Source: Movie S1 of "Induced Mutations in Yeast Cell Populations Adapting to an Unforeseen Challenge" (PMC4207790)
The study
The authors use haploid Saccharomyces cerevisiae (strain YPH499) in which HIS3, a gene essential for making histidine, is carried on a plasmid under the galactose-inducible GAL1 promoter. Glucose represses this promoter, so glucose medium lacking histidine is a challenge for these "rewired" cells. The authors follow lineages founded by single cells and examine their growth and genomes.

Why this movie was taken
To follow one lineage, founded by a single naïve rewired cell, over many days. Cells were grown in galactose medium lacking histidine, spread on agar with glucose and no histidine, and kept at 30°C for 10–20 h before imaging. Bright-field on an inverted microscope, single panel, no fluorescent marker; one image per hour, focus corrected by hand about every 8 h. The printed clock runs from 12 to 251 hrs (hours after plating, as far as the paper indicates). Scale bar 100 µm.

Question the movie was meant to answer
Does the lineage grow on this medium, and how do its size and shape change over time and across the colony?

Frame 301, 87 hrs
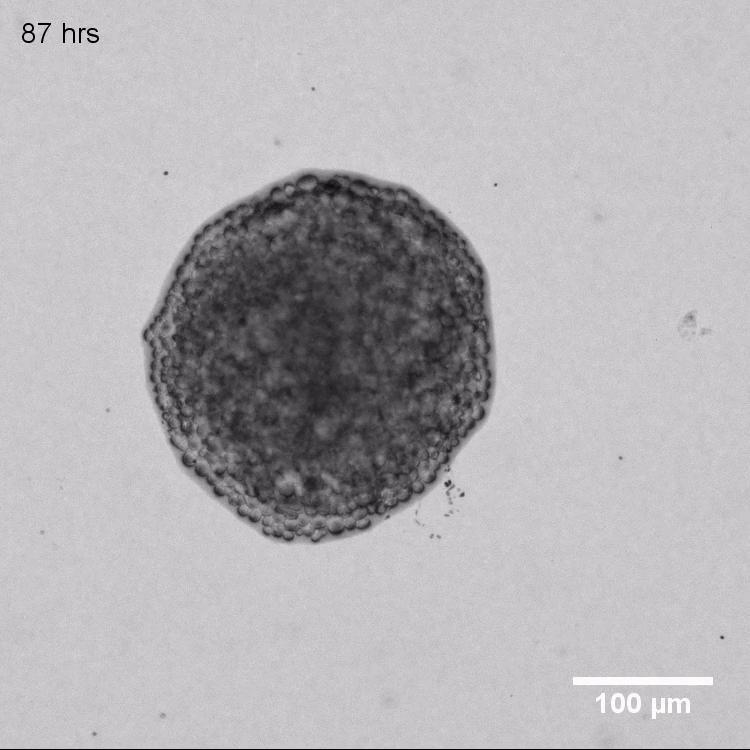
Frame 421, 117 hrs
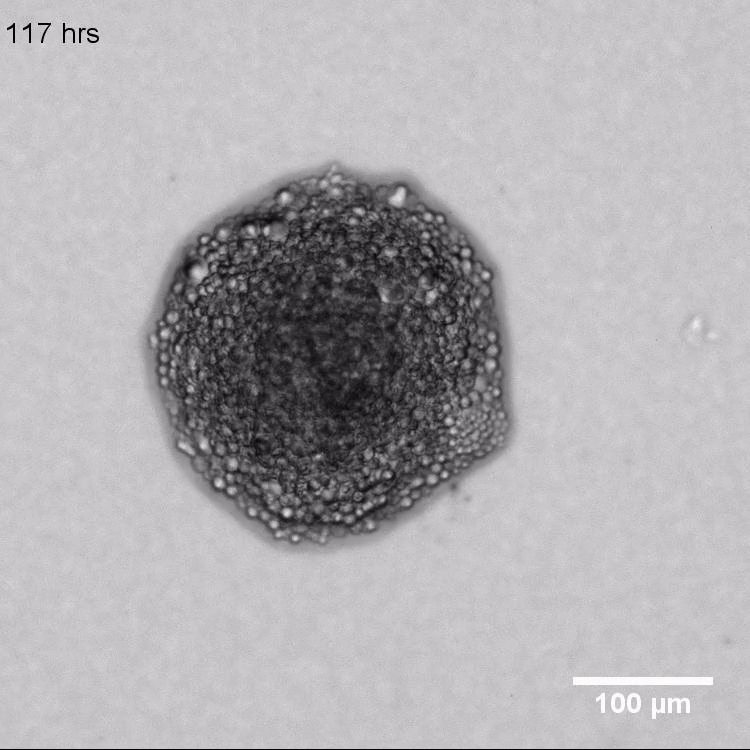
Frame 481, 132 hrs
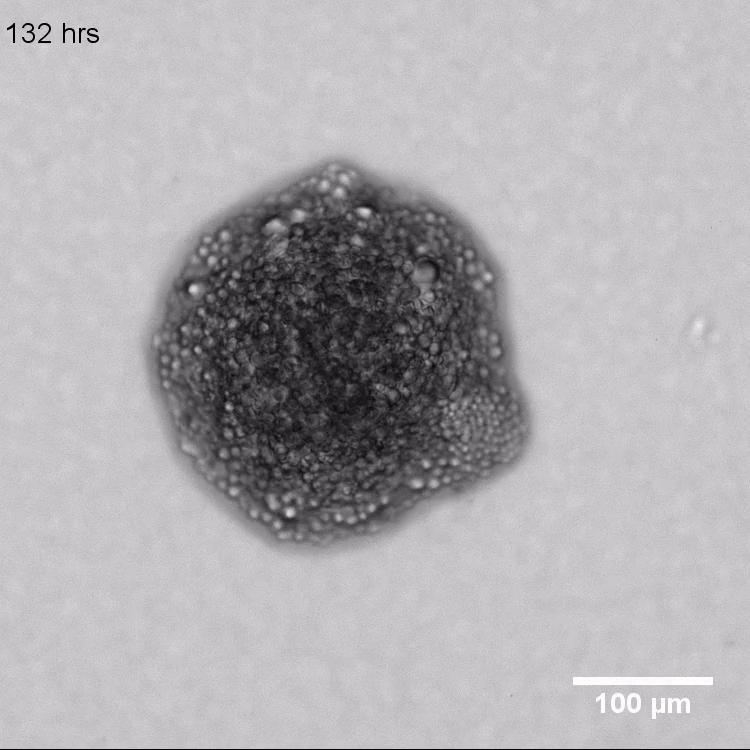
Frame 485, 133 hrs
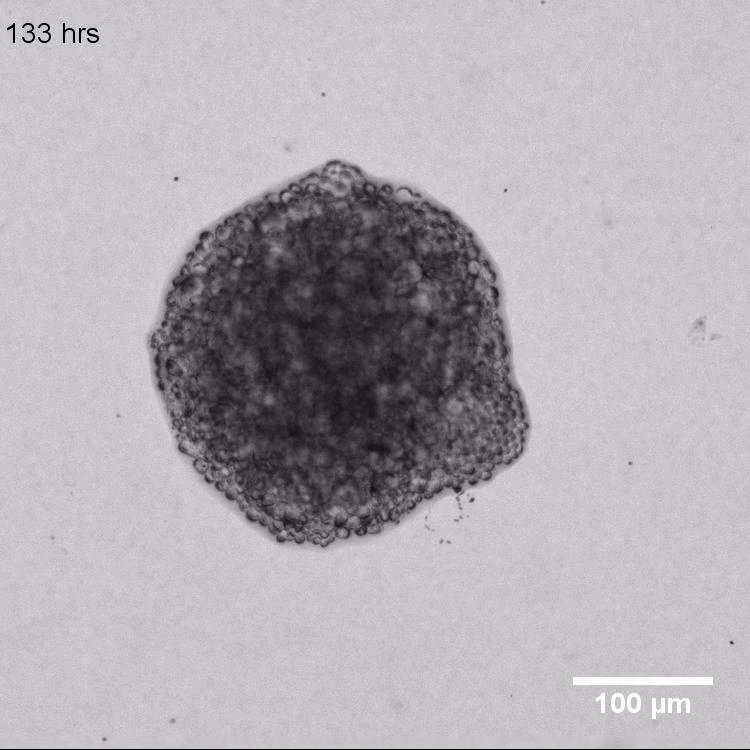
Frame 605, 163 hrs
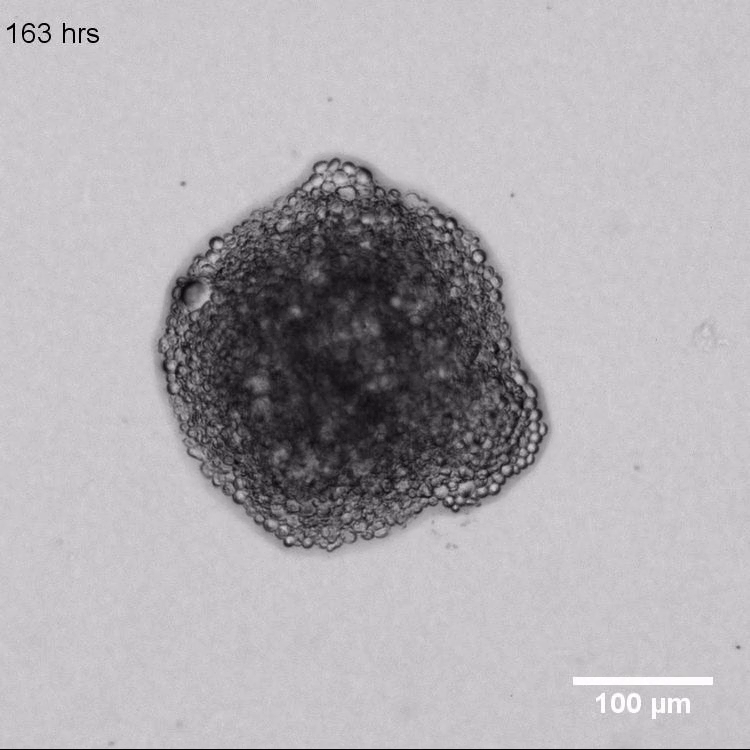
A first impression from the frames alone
A clone-like patch of small, fast-dividing cells appears in a nearly arrested colony and stays sharply bounded. Seen: the rim is almost static from 87 to 107 hrs. By 112-117 hrs a compact patch of small, packed cells about 40 µm across pushes the edge out, and it continues for days while larger neighbours on the same agar do not join. Established: GAL1 is repressed in glucose, so these cells need some restored histidine supply. Inference: one or a few cells entered a state passed to daughters (mutation, plasmid gain or stable derepression). The sharp boundary argues against a diffusible nutrient, and the onset within hours after a day of standstill suggests a switch rather than gradual improvement.

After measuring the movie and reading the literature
Stalled yeast colony restarts from one patch
In one yeast colony that had almost stopped growing because it could not make enough histidine, a small patch at the edge began to push outward again while the edge right beside it stayed still, which is a behaviour the authors already describe as a growth focus.

What cannot be tested here comes first: the movie shows neither ancestry, inheritance, HIS3 expression nor genotype, and there is one patch in one colony with no second movie.

Rewired yeast can make histidine only through a glucose-repressed promoter. The colony first grows fast (area doubling about 3 h), then nearly stops: 0.33% per hour at 88-104 h. The reported patch is real. After registration on the fixed debris, its rim leaves baseline at 105-106 h under four segmentation settings, slightly earlier than the frames given. During 107-119 h the same 5 of 120 angular sectors exceed 0.8 µm/h under every setting, and the peak sector gains about 25 µm by 131 h. The rim just beside it, at 48-66 degrees, does not advance. Close-ups show small packed cells. Their spacing is below that of other rims at 10 of 10 times at 111-129 h, against 5 of 7 before and 4 of 8 after.

Several measurements narrow the first reading. Other sectors, near 195-222 and 270-291 degrees, move at 0.4-0.8 µm/h in the same hours, though with small net gains (4-8 µm at the angles listed). The patch is the strongest outgrowth, not the only one. Its front slows to about 0.24 µm/h by 131-150 h. The spacing measure depends on focus and rests on few cells, and blob diameter did not show a consistent drop. The inner border is mixed, and one outer edge coincides with debris.

The best explanation is a sub-lineage founded by one or a few cells that regained enough HIS3 function. This is inferred. A nutrient leak is less likely, because the fastest front is not at the debris and the far side of the debris stays still until 150 h. Pure gathering of cells fits poorly with the added area, but single cells were not followed. Mutation, plasmid gain and stable expression remain open.

The source paper already reports this. It describes staggered foci as initiation cores of adapted sub-lineages that are not immediately fast, and Figure 1c shows this same bulge. Eleven of 28 separately plated, sequenced strains had no SNP or indel. A later URA3 study shows escape of some microcolonies with inherited high expression.

What is left is the timing, front speed and cell spacing of one patch, including its slowing, which growth into extra layers could explain. The finding is sound but belongs to the authors, so it scores low.

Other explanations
A) Histidine or nutrient from debris or dead cells (about 13%). For: debris lies beside the patch, and the colony contains old swollen cells. Against: the fastest front is at 27 degrees, not at the debris (about 45); the rim on its other side (54-66 degrees) is still until 150 h; later outgrowths are far from debris. A very short-range effect is not excluded.
b) Gathering or squeezing out of existing cells (about 7%). Against: area outside the old rim rises to about 1800 µm² by 132 h, and cells pack closer. For: corrected radii at 48-66 degrees fall by up to about 2 µm over 107-119 h; uncorrected they do not, so most of this comes from the focus correction. Individual cells were not followed.
c) Focus or drift artefact (under 2% for the bulge; larger for the cell-size part). Against: same 5 sectors under 4 settings, and direct views at several focus levels.
d) A variant already present in the microcolony: not excluded by the movie; the paper argues against it.
The reader's two arguments are too strong: the sharp edge partly coincides with debris, and a clone growing from one cell looks sudden when it becomes visible.

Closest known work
Nearest: PMC4207790 (opened, the source): same colony, same patch, same reading. Left as new: only the timing, front speed and spacing of 1 patch.
PMC5919758 (opened by passages): URA3 under other promoters with a drug; most yeast microcolonies stay small while some resume, with high URA3-mRuby inherited within the growing one. Same escape logic; differs in gene, challenge, and in comparing separate microcolonies with measured expression.
PMC3445480 (opened by passages): HIS3 on cell-cycle promoters with 3AT; many cells form adapted colonies and the state is inherited; no foci movie in the passages read.
PMC12642563 (opened by passages, preprint): theory of arresters and recoverers after a nutrient shift; other challenge, hours rather than days.

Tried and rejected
Radii without drift correction. Whole-colony area as a detector: 0.33, 0.28, 0.41 %/h before, across and after onset, so it misses the event. LoG diameter as a size measure: too coarse and focus-dependent. Counting founders by eye at 103-107 h: failed. Sharp inner clone border: not supported. 'No neighbouring rim retreated' and 'all neighbours static': narrowed after a check. A third-dimension test of the slowing could not be run on single-plane bright-field images.

